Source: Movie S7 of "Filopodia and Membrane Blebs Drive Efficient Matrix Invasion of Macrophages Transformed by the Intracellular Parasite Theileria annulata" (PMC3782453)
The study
The authors embed bovine macrophages, infected and transformed by the intracellular parasite Theileria annulata (line TaH12810), in three-dimensional gels. They use live and fixed-cell microscopy to study how the cells move, what shapes they take and where actin and associated proteins are found.

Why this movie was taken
It is the grey-scale transmitted-light view (apparently DIC) of TaH12810 cells in matrigel, paired with a separate fluorescence movie (S8) of EGFP-actin in the same field. No fluorescence is shown here and no drug treatment is mentioned. Single panel. The caption gives one image every 60 s for 300 min, but the printed clock runs from 0 to 180 min; the clock should be trusted. The file order and run time fit Movie S7, but the 180 min length also matches the caption of Movie S9 (DIC, cells expressing EGFP-MAP4K4), so the expressed construct is not fully certain. Scale bar 10 µm.

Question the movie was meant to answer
How do the shape, surface and position of an infected macrophage in matrigel change over time?

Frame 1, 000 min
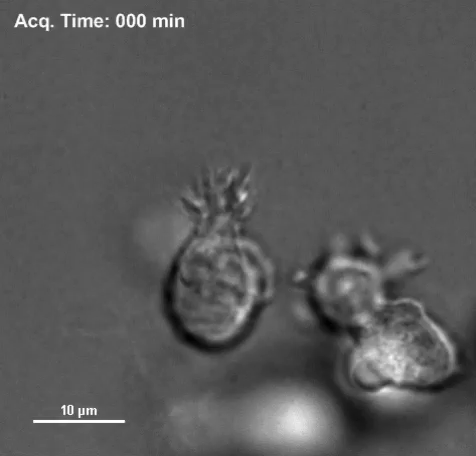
These are bovine macrophages transformed by *Theileria annulata*, whose schizont lives free in the host cytoplasm and, from other work, keeps its host proliferating and makes it invasive (PMC6033098). Matrigel, a laminin- and collagen IV-rich gel, surrounds the cells, so to move they must push protrusions into it or squeeze through it. In other leukocytes in 3D, actin polymerisation drives ruffles and finger-like extensions, while actomyosin contraction squeezes the cell body and can raise pressure-driven blebs. The movie asks how an infected cell uses such surface activity over three hours, and whether it travels.

The isolated macrophage is already polarised: its body is a compact oval about 11 µm wide, and one pole carries a tuft of branching, finger-like projections roughly 6 µm long, while the opposite pole is smooth and rounded. A curved fold of membrane on its flank could be a ruffle or a broad bleb. The paired fluorescence movie of this field shows EGFP-actin concentrated in the tuft and weak in the body, so the tuft is an actin-rich pole, but one frame cannot tell whether it is a leading edge or a trailing uropod. Nearby, a rounder cell bears several short projections and touches a granular cell with a lobed outline and a strong EGFP-actin signal; they may be adherent neighbours. The schizont cannot be distinguished from the host's own textured contents.

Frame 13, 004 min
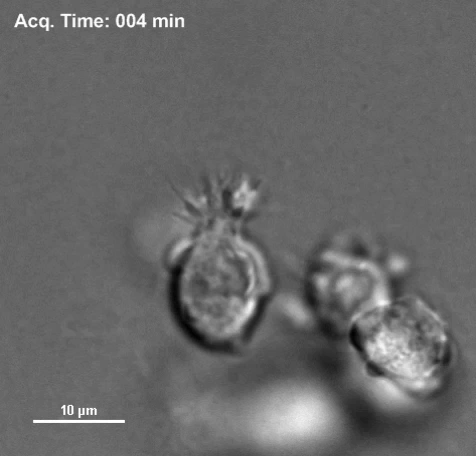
The isolated macrophage runs two kinds of surface activity at once without travelling: a lasting tuft at one pole and short-lived bulges on its flanks. Smooth bulges rise on one shoulder, then the other, and reshape within about a minute. At 3 min one is a thin-walled, rounded dome, and by 4 min both shoulders carry one. This favours blebbing for the earlier flank fold, although the pointed bulge at 2 min looks more like a ruffle or a fold. In other cells, actomyosin pressure lifts membrane off the cortex, and a new cortex then pulls it back. That is probably the cycle here, but images a minute apart miss the expansion itself.

The tuft's fingers stay at the same pole and splay slightly, so they are more stable than the bulges and may grip the gel.

The granular cell drops its lobed outline and rounds up, with clear blebs at 3 min that have largely subsided by 4 min. This reversal suggests active contractility, though early cell death remains possible.

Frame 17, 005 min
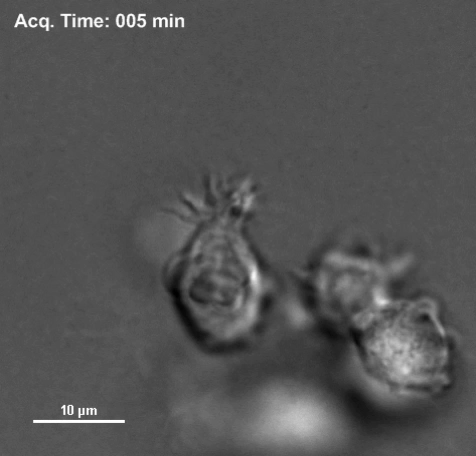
The isolated macrophage has taken back most of its shoulder bulges within a minute and drawn the front of its body into a taper. The bulge on one shoulder is gone and the other has shrunk to a low cap farther down the flank, so the oval becomes pear-shaped below the tuft. This fits cortical contraction retracting blebs, probably by myosin, though ruffles folding back would look similar. The tuft keeps its place while its outer fingers bend sideways, and the rounded pole does not advance: the cell changes shape without travelling. An oval body about 6 µm wide now stands out inside, possibly the nucleus, but a small focus change could have revealed it.

The granular cell raises new thin-walled bulges, beside its neighbour and at its far corner, as an earlier small bleb disappears. Such renewed turnover makes early death less likely, without excluding it. The neighbour shows a longer, finger-like projection where only a blurred knob was visible, through either extension or tilting into focus.

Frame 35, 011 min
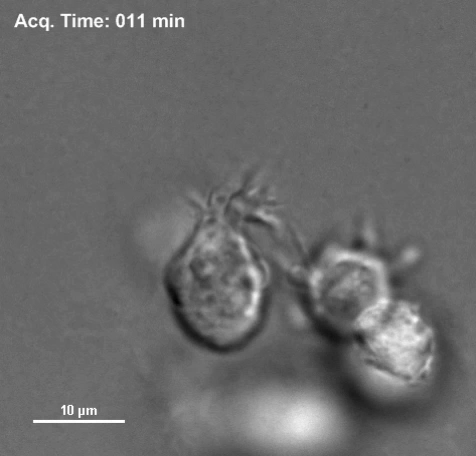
The isolated macrophage still blebs in place, while its tuft turns out to be less fixed than I suggested: the base holds, but the fingers remodel. Its bulges shift from one shoulder at 6–7 min to the other by 8–9 min, then to a small bleb lower on that flank at 10 min, mostly withdrawn by 11 min. Cortical weakening and repair probably move around the cell, with no net advance.

The tuft's fingers increasingly lean toward the neighbour, and at 11 min fine strands span much of the gap. They could be new extensions from either cell, or existing ones tilting into focus; true contact is unproven.

The granular cell repeatedly raises and retracts blebs at opposite ends, including a large one gone within a minute, as its visible width falls from about 11 to 8.5 µm. Strong contraction, tilting out of focus or shrinkage in early death could explain this. Its stationary neighbour keeps its projections. The isolated cell's inner oval has faded, so its identity as the nucleus remains unsupported.

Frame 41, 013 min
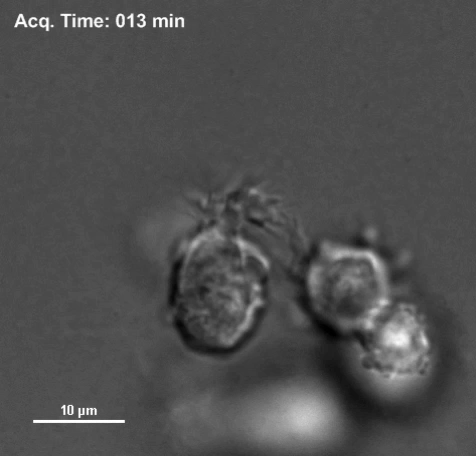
The isolated macrophage goes through another squeeze-and-bulge cycle without moving. By 12 min it has withdrawn its flank bleb almost completely and become a smooth, narrower oval. By 13 min it is broader at the front, with a new thin-walled bulge on the shoulder facing its neighbour. A bright inner line beneath this bulge could be the old cortex left behind as the membrane lifted, or just a fold. Contraction probably raises pressure that escapes where the cortex is weak.

The tuft keeps its position but looks shorter and more tangled, joined to the body by a narrow neck. Its strands still reach toward the neighbour, whose own facing projection fades by 13 min, so both cells probably contributed to the bridge; a focus shift could hide it.

The granular cell narrows to about 7.5 µm, and small beads of roughly 0.5–1 µm now fringe its edge in place of large blebs. This makes early death more plausible, but vigorous small-scale blebbing or the focus shift could look alike.

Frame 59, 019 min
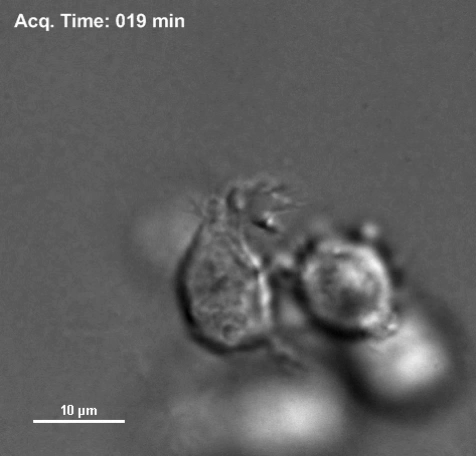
The isolated macrophage now pushes out a second protrusive zone, on the flank facing its neighbour, and is no longer polarised around the tuft alone. After withdrawing its shoulder bleb by 14 min, it sends irregular projections from this flank at 15–16 min and a broad, pointed corner by 17 min. The corner then frays and pulls back, leaving thin strands a few micrometres long beside the formerly smooth pole at 19 min. Pointed shapes and trailing strands fit actin-driven protrusions, perhaps gripping the gel as they retract, better than pressure-driven blebs. The body tapers into the tuft, as if under tension, but does not travel.

The granular cell's in-focus part shrinks steadily toward the neighbour, from about 7.5 µm to a 2–3 µm remnant, while a rounded, blurred body remains in its place below focus. A cell sinking through the focal plane can keep a sharp edge as its visible section shrinks, so this cell has probably withdrawn deeper. In the paired movie its bright EGFP-actin patch shrinks with it and the neighbour, though slightly wider, gains no comparable brightness. This argues against a lobe drawn back into the neighbour; engulfment or partial lysis remains possible.

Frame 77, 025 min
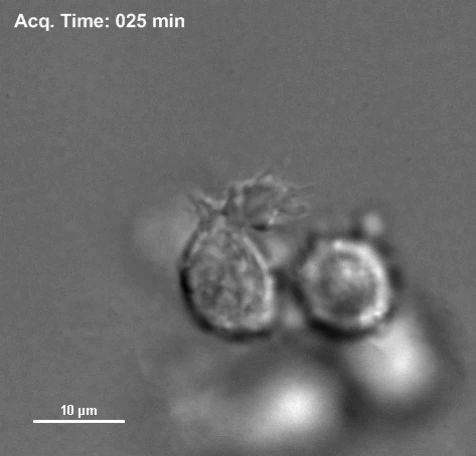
The isolated macrophage repeats its side protrusion and again pulls it back without clear travel, while the tuft remains its lasting polarity. The strands beside its smooth pole shorten from 19 to 21 min and fade by 22 min. As the body skews toward the neighbour at 23 min, a new pointed corner forms there, tapers at 24 min and is gone by 25 min, leaving a rounded oval whose rear pole lies about 1 µm further in. This suggests probing by brief actin-driven protrusion, with little or no lasting displacement from each attempt. Small bulges on the opposite flank at 23 min smooth out within a minute, so blebbing probably continues alongside. The tuft remains two splayed clusters on a narrow neck as its fingers keep rearranging.

The neighbour keeps only a rough edge where the granular remnant was by 22 min, and does not visibly enlarge. The blurred body beneath stays in place, which favours a granular cell that has moved below focus over one retracted into, or engulfed by, its neighbour.

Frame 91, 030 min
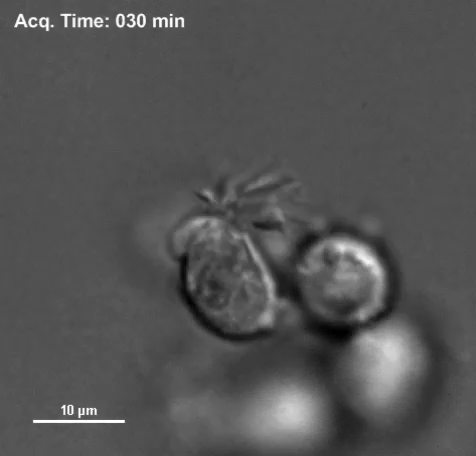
The isolated macrophage gives its clearest bleb cycle so far, again without travelling. From a slight swelling at 26 min on the flank away from its neighbour, a smooth bulge about 2.5 µm deep stands out by 27 min. It is free of granules, and the granular body keeps a sharp edge behind it, as expected if pressure lifted membrane off the cortex and only fluid cytoplasm flowed in. The cell takes it back by 28 min, and by 30 min a new one caps the shoulder higher on the same side, beside the tuft. Recovery within about a minute fits rebuilding of a contractile cortex, probably actomyosin.

The opposite rear corner sends a short projection toward the neighbour at 27–28 min, largely withdraws it by 29 min and shows it again at 30 min, so side probing continues. The tuft's fingers rearrange and look straighter by 30 min, while their base holds.

The neighbour stays put and becomes smoother and rounder, with a small bead on its edge coming and going.

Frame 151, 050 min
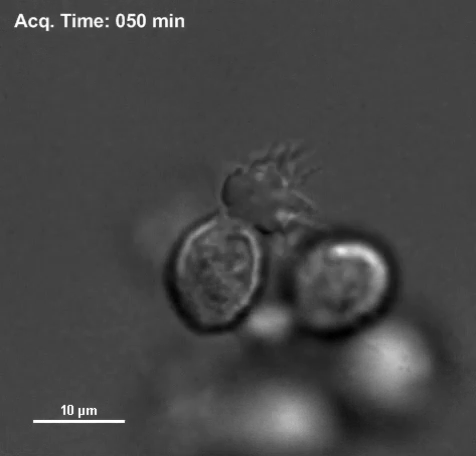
The isolated macrophage now builds a lobe from its tuft, its first protrusion to grow steadily rather than collapse within minutes. The tuft's base swells into a small rounded lobe by 34–36 min and keeps enlarging to about 7 µm across by 50 min, still bearing fingers along its far margin. EGFP-actin in the paired movie stays concentrated as tuft becomes lobe, so the lobe grows out of this cell's own actin-rich pole. Cytoplasm probably enters from the body through the narrow junction between them, pushed by cortical contraction while actin shapes the fingered margin. The lobe looks smoother than the granular body, so larger organelles probably stay behind.

The shoulder bleb subsides by 31 min, rises again at 32–33 min and is gone by 34 min. The body then stays a fairly smooth oval whose rear pole advances by no more than about 1 µm. Pressure may now be released into the lobe. This growth makes a leading protrusion more plausible than a trailing uropod.

Beside the rear corner, a blurred rounded body brightens from about 37 min and persists, possibly the side projection below focus. The neighbour stays put and becomes slightly more oval.

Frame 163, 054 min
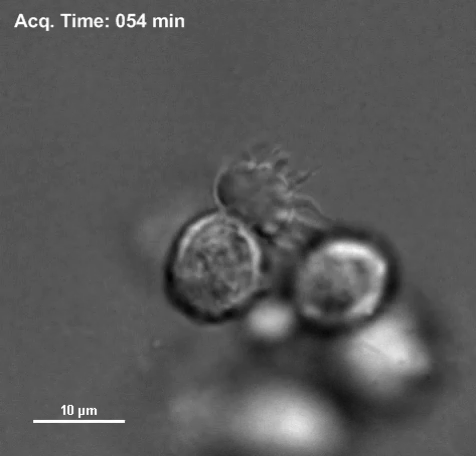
The isolated macrophage keeps its lobe but stops enlarging it, and shortens its body instead. Its rounded rear pole draws in by about 1 µm, mostly by 52 min, while the junction with the lobe holds, so the oval becomes rounder. Rear cortical contraction, probably by myosin, could do this and push cytoplasm forward. Yet the lobe stays about 7 µm across, so volume may instead have shifted out of the focal plane. This is a shape change, not yet travel.

The lobe redistributes its fingers: those on its far margin shorten by 54 min, while straight strands several micrometres long stand out on the neighbour-facing side from 52 min and reach the neighbour's edge in projection. Their straightness suggests actin bundles, perhaps under tension, but grip on the neighbour or gel is unproven. The lobe's opposite side stays smooth, so its protrusive activity is itself polarised.

The neighbour rounds up by 52 min, then becomes angular by 54 min without moving, probably through local cortical remodelling.

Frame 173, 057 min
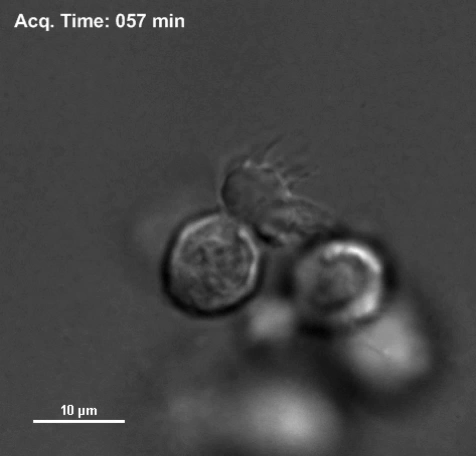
The isolated macrophage uses its lobe to probe in changing directions while the body stays put. At 55 min a short point rises at the lobe's far corner, on its smoother side. By 56 min it has become a tapered, hooked projection about 2-3 µm long that draws the lobe out, and by 57 min it is gone and the lobe is rounded again. The protrusive polarity I described at 54 min is therefore only transient.

As the hook withdraws, the lobe spreads a folded, sheet-like extension toward the neighbour by 57 min, where there had been separate strands. This is probably an actin-driven ruffle filling in between bundles, although strands coming together or tilting into focus could look similar. Straight fingers persist on the far margin, so several actin structures probably coexist.

The neighbour becomes angular at its lower edge at 56 min, then rounds up. A curved inner line at 57 min could be cortex left beneath a broad bleb, or just a fold or focus shift.

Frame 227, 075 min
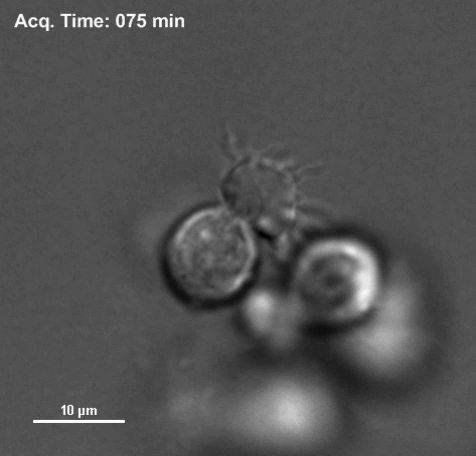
The isolated macrophage holds its lobe at about 7-8 µm while its surface keeps turning over, so the lobe is now a stable but not advancing protrusion. The sheet facing the neighbour breaks up into strands by 60 min, which fits a short-lived ruffle. Fingers on the far margin shorten and thicken by 63 min, and then one slender group reaches several micrometres sideways at 66 and again at 72 min. By 75 min a crooked projection has risen from the smoother corner. Actin probably assembles and disassembles here within minutes, without lasting grip.

The body stays smooth, without the large blebs seen earlier, and draws toward the lobe by about 1 µm. Small as it is, this step adds to earlier ones: the rear pole now lies roughly 4–5 µm ahead of its starting position, while the body has become smaller and rounder. The rear is therefore following slowly, as expected if contraction passes cytoplasm forward.

Beside the rear corner, the blurred body resolves between 72 and 75 min into a sharper bead and a fainter part. It may be a projection reshaping or rising into focus; its owner is unclear. The neighbour bulges briefly toward the lobe at 69 min, then rounds up in place.

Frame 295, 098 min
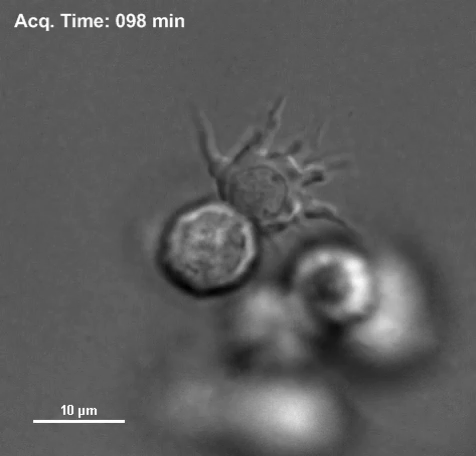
The isolated macrophage turns its lobe into a branched, spreading front and probably begins moving internal contents into it. A rounded inner boundary is visible beside the junction by 79 min, about 2–3 µm wide, and grows to about 5–6 µm by 87–90 min, filling much of the lobe by 98 min. In the paired movie a round area poor in EGFP-actin appears in the same place and is ringed by brighter actin from about 90 min. Its gradual appearance from the body side suggests a large organelle squeezing through, perhaps the nucleus with or without the schizont; in other cells the nucleus is the main obstacle to passing a narrow gap (PMC6627020). A swelling vacuole or the nucleus of an overlapping cell could look similar.

The lobe withdraws its crooked projection by 79 min and carries short fingers at 83 min. From 90 min these lengthen into crooked, branching arms, some 7–9 µm long by 98 min. This fits sustained actin assembly, now on the previously smoother corner too. The rear draws in by about 1 µm, mostly by 83 min, and the body loses about 0.5 µm in diameter, but adhesion and traction remain unproven.

The neighbour bulges on its far flank at 83 min, then narrows by 98 min, through rounding up or leaving focus.

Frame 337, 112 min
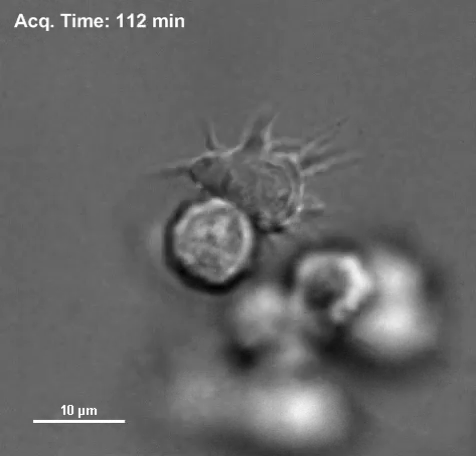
The isolated macrophage expands its front sideways, away from the neighbour, and seems to supply it from the body. The lobe widens from about 9 to 12 µm as the body narrows by roughly 0.5 µm and its rear draws in by about as much. This fits cortical contraction pushing cytoplasm forward, although volume could also shift out of the focal plane. The body remains beside the lobe, so this is redistribution, not yet clear travel.

Fingers lead the expansion: new ones point sideways by 102 min, lengthen by 107 min, and their shared base fills into a wedge by 109 min and a rounded lobe by 112 min. Actin bundles probably open or grip the gel before cytoplasm follows. The long arms of 98 min have shortened or been replaced, so individual arms are not sustained. Small rounded loops at an arm tip at 100 and 109 min, and a brief bulge toward the neighbour at 109 min, probably represent ruffles or tiny blebs.

The inner round boundary stays within the lobe until 109 min and looks like curved folds at 112 min, but the paired movie still shows one round, actin-poor area ringed by actin, so the enclosed body is probably intact and the folds reflect focus. The neighbour becomes angular without moving.

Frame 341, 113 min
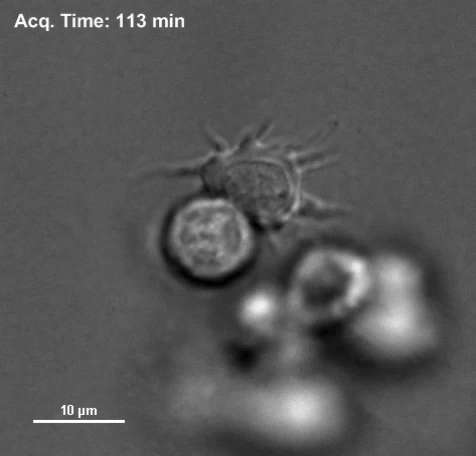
The isolated macrophage quickly takes back part of its sideways expansion and redirects protrusion toward its neighbour. Within a minute the lobe's outer corner retreats by about 1 µm and rounds up, while its long arm stays anchored in place or even reaches slightly farther. This probably reflects local cortical contraction around a more stable actin bundle. On the neighbour-facing side, a stubby projection lengthens by 2–3 µm into a tapered arm, as several far-margin fingers shorten.

The lobe's curved folds give way to a smooth, nearly complete oval about 7 µm across with granular contents, as expected if the enclosed body had only left focus. It could be a nucleus, with or without the schizont. Because the body stays round and granular beside it, a second, overlapping cell deserves mention, but the lobe's origin in this cell's own actin-rich tuft makes one cell in two parts more likely. A vacuole or folded membrane is still possible.

The body's rear draws in by roughly 0.5 µm and the neighbour loses its angles, but a small focus shift may contribute to both.

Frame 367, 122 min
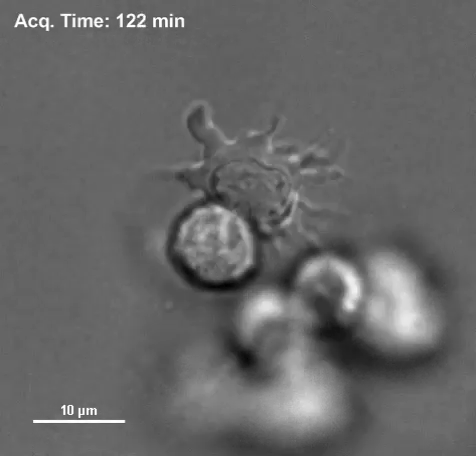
The lobe-bearing region now combines blebbing with one sustained protrusion. On its neighbour-facing flank, a clear, thin-walled dome appears at 116 min and is gone by 117 min; a larger one, about 2 µm deep, rises by 119 min and gives way to short fingers by 120 min. As in the body's earlier blebs, probably only fluid cytoplasm enters before a contractile cortex re-forms, although a brief ruffle could look similar.

On the opposite front corner, a thin finger lengthens from 117 to 119 min, thickens at its base and by 122 min is a club-shaped arm 7–8 µm long with a swollen tip. EGFP-actin fills this arm in the paired movie. Cytoplasm again seems to follow an actin-built finger, while others shorten within minutes.

The oval persists as the front remodels, and EGFP-actin forms a bright rim around it, so it displaces the actin-rich cytoplasm as a nucleus or other large organelle would. The rounded body loses about 0.5 µm in diameter, roughly a seventh of its volume if spherical, which continues its slow shrinkage and still fits a body feeding the lobe. A second, overlapping cell is not strictly excluded. Neither part clearly travels here. The blurred neighbour looks narrower, by rounding or focus.

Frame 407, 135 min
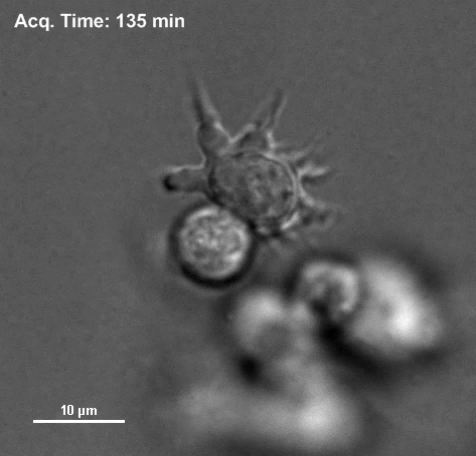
The lobe-bearing region converts its broad, spreading margin into a few long, quickly exchanged arms around a compact core. The club-shaped arm does not last: it shrinks to a stub by 124 min, and a straight arm 8–9 µm long replaces it at about the same corner by 131 min, then thickens at its base. The outer side arm lengthens and curves by 133 min, then becomes a blunt, thick stub by 135 min. On the neighbour-facing side, a thin arm of about 10 µm appears by 133 min and is gone two minutes later. The arms and their bases carry EGFP-actin in the paired movie, so actin probably extends them, but no displacement follows any single arm, and grip cannot be judged.

The granular oval enlarges to about 9–10 µm and nearly fills the space between the arms, so it is probably a central mass of cytoplasm and organelles rather than just a nucleus. The rounded body narrows by a little under 1 µm, about a fifth of its volume if spherical. Shrinkage of the one beside growth of the other supports transfer from body to lobe, although two overlapping cells or a focus shift could look the same.

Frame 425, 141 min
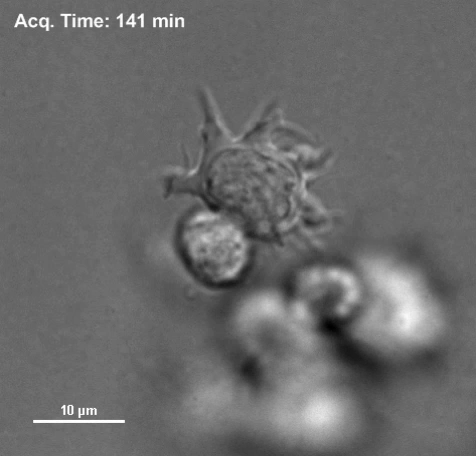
The lobe-bearing region extends and retracts its arms within a few minutes around a core that stays put, so these arms behave as probes rather than traction structures. On the outer side, a thin thread emerges from the blunt stub at 136 min, and by 138 min it has become a bent, tapered arm about 11 µm long with a thickened base. Much of this is lost within a minute, leaving only about 4 µm by 141 min. The arm at the adjacent corner peaks at 137 min, shrinks to a stump by 140 min and then sharpens again, so each arm probably runs its own cycle of actin assembly and withdrawal. Some apparent shortening could be tilting out of focus.

On the far and neighbour-facing sides, straight fingers at 136–138 min thicken and curl, giving way to curved folds by 141 min. Webbing between bundles, or ruffling as they retract, could explain this. The rounded body becomes slightly narrower and oval at 141 min, while the blurred neighbour stays put.

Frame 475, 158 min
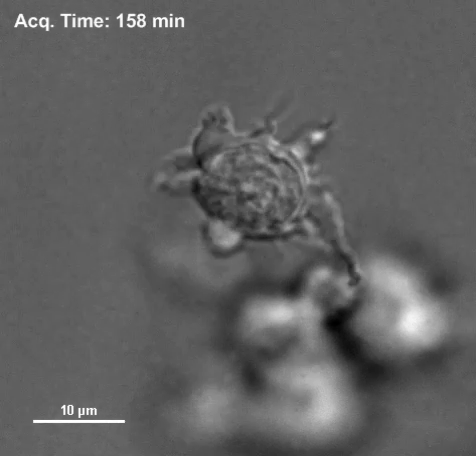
The macrophage is now drawing the last of its old cell body into the lobe, completing a transfer that began when the lobe formed. The rounded body had already lost more than half its volume by 141 min; it then shrinks from about 8 to 6.5 µm wide by 152 min, and faster, to a smooth 4 µm knob at 158 min. The lobe's granular core widens by about 1–1.5 µm, roughly what the lost volume would add. In the paired movie the body's faint signal falls away after 152 min, while brighter cytoplasm gathers at the core's rear, beside the dimmer round area. Rear contraction, probably by myosin, could squeeze the contents through the narrow junction. The bulk of the cell now lies 7–8 µm to the tuft side of the old body. Engulfment or sliding out of focus is less likely but not excluded.

Arms around the core keep exchanging. A thin thread curving toward the neighbour at 155 min becomes, or is replaced by, a thicker arm about 10–11 µm long by 158 min, its knobbed tip overlapping the neighbour's edge. Grip there is unproven. At the opposite corner, fingers give way to a broad lobe with a beaded tip, perhaps small blebs or ruffles. The neighbour becomes smaller and more blurred, probably partly by leaving focus.

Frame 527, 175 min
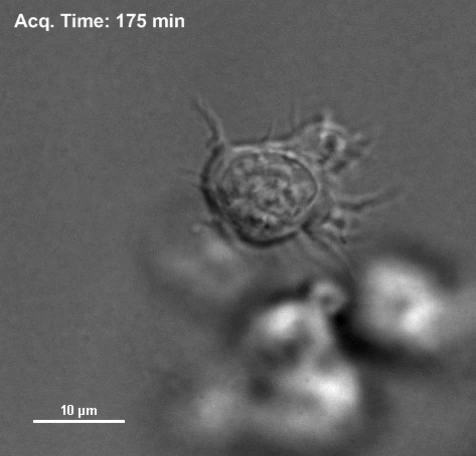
The macrophage finishes withdrawing its old cell body and gathers most of its protrusions on the side facing the neighbour. The 4 µm knob shrinks by 161 min and leaves only a rough edge by 163 min, so retraction was quick and complete, probably through myosin contraction. The body's EGFP-actin signal is gone by then in the paired movie. The core does not visibly swell, as expected for so small a volume. A faint blurred shape remains below focus nearby, but a similar shape lay beside the body from the start, so it may be another object. Afterwards the core shifts only about 1 µm toward the neighbour, so travel nearly stalls.

The outer side loses its arms: a thin one about 8 µm long at 161 min gives way to a beaded bulge at 163 min and fine hairs by 175 min. One corner arm thickens by 163 min, stays long to 169 min and then thins, outlasting most earlier arms. Opposite, EGFP-actin builds up from 163 min into a crescent along the neighbour-facing edge, where fingers lengthen into 7–8 µm spikes at 172 min and become a folded, probably ruffling lobe by 175 min. The cell has probably turned its actin-rich front toward that side.

The arm to the neighbour thins to a thread, thickens briefly at 171 min and is a thread again by 175 min, still spanning the gap. It may be a tether, yet neither cell clearly closes on the other. The clearer rim around the granular core probably marks cytoplasm without large organelles.

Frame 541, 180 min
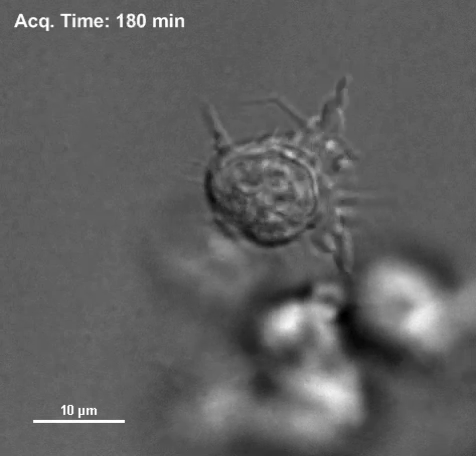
The macrophage ends the movie by turning its ruffling lobe into discrete arms while its core stays in place. From 176 min a thin spike rises out of the lobe, reaches its longest by 179 min and is a thicker, beaded arm about 6 µm long at 180 min. Cytoplasm probably again follows an actin-built finger. Beside it, a second finger appears at 179 min and is sharply kinked by 180 min, perhaps buckling or deflected by the gel. In the paired movie EGFP-actin lines this whole neighbour-facing edge as a crescent and runs into the arms at both its ends, so the cell now has a broad actin-rich front here.

The threads toward the neighbour become two parallel strands by 178 min, turn wavy at 179 min and end as a thicker, blunt arm that seems to stop short of the neighbour. That waviness suggests slack, so my idea of a tether is weakened. The opposite corner arm persists, perhaps through gel adhesion.

Over three hours this cell protrudes almost constantly but travels slowly. Its rear crept forward by roughly 7 µm in the first 100 min, paused until about 141 min, and was then drawn in completely, so the main mass ends about 11–12 µm from where it began. Most arms came and went without displacement, so travel here follows transfer of the cell body rather than protrusion alone.

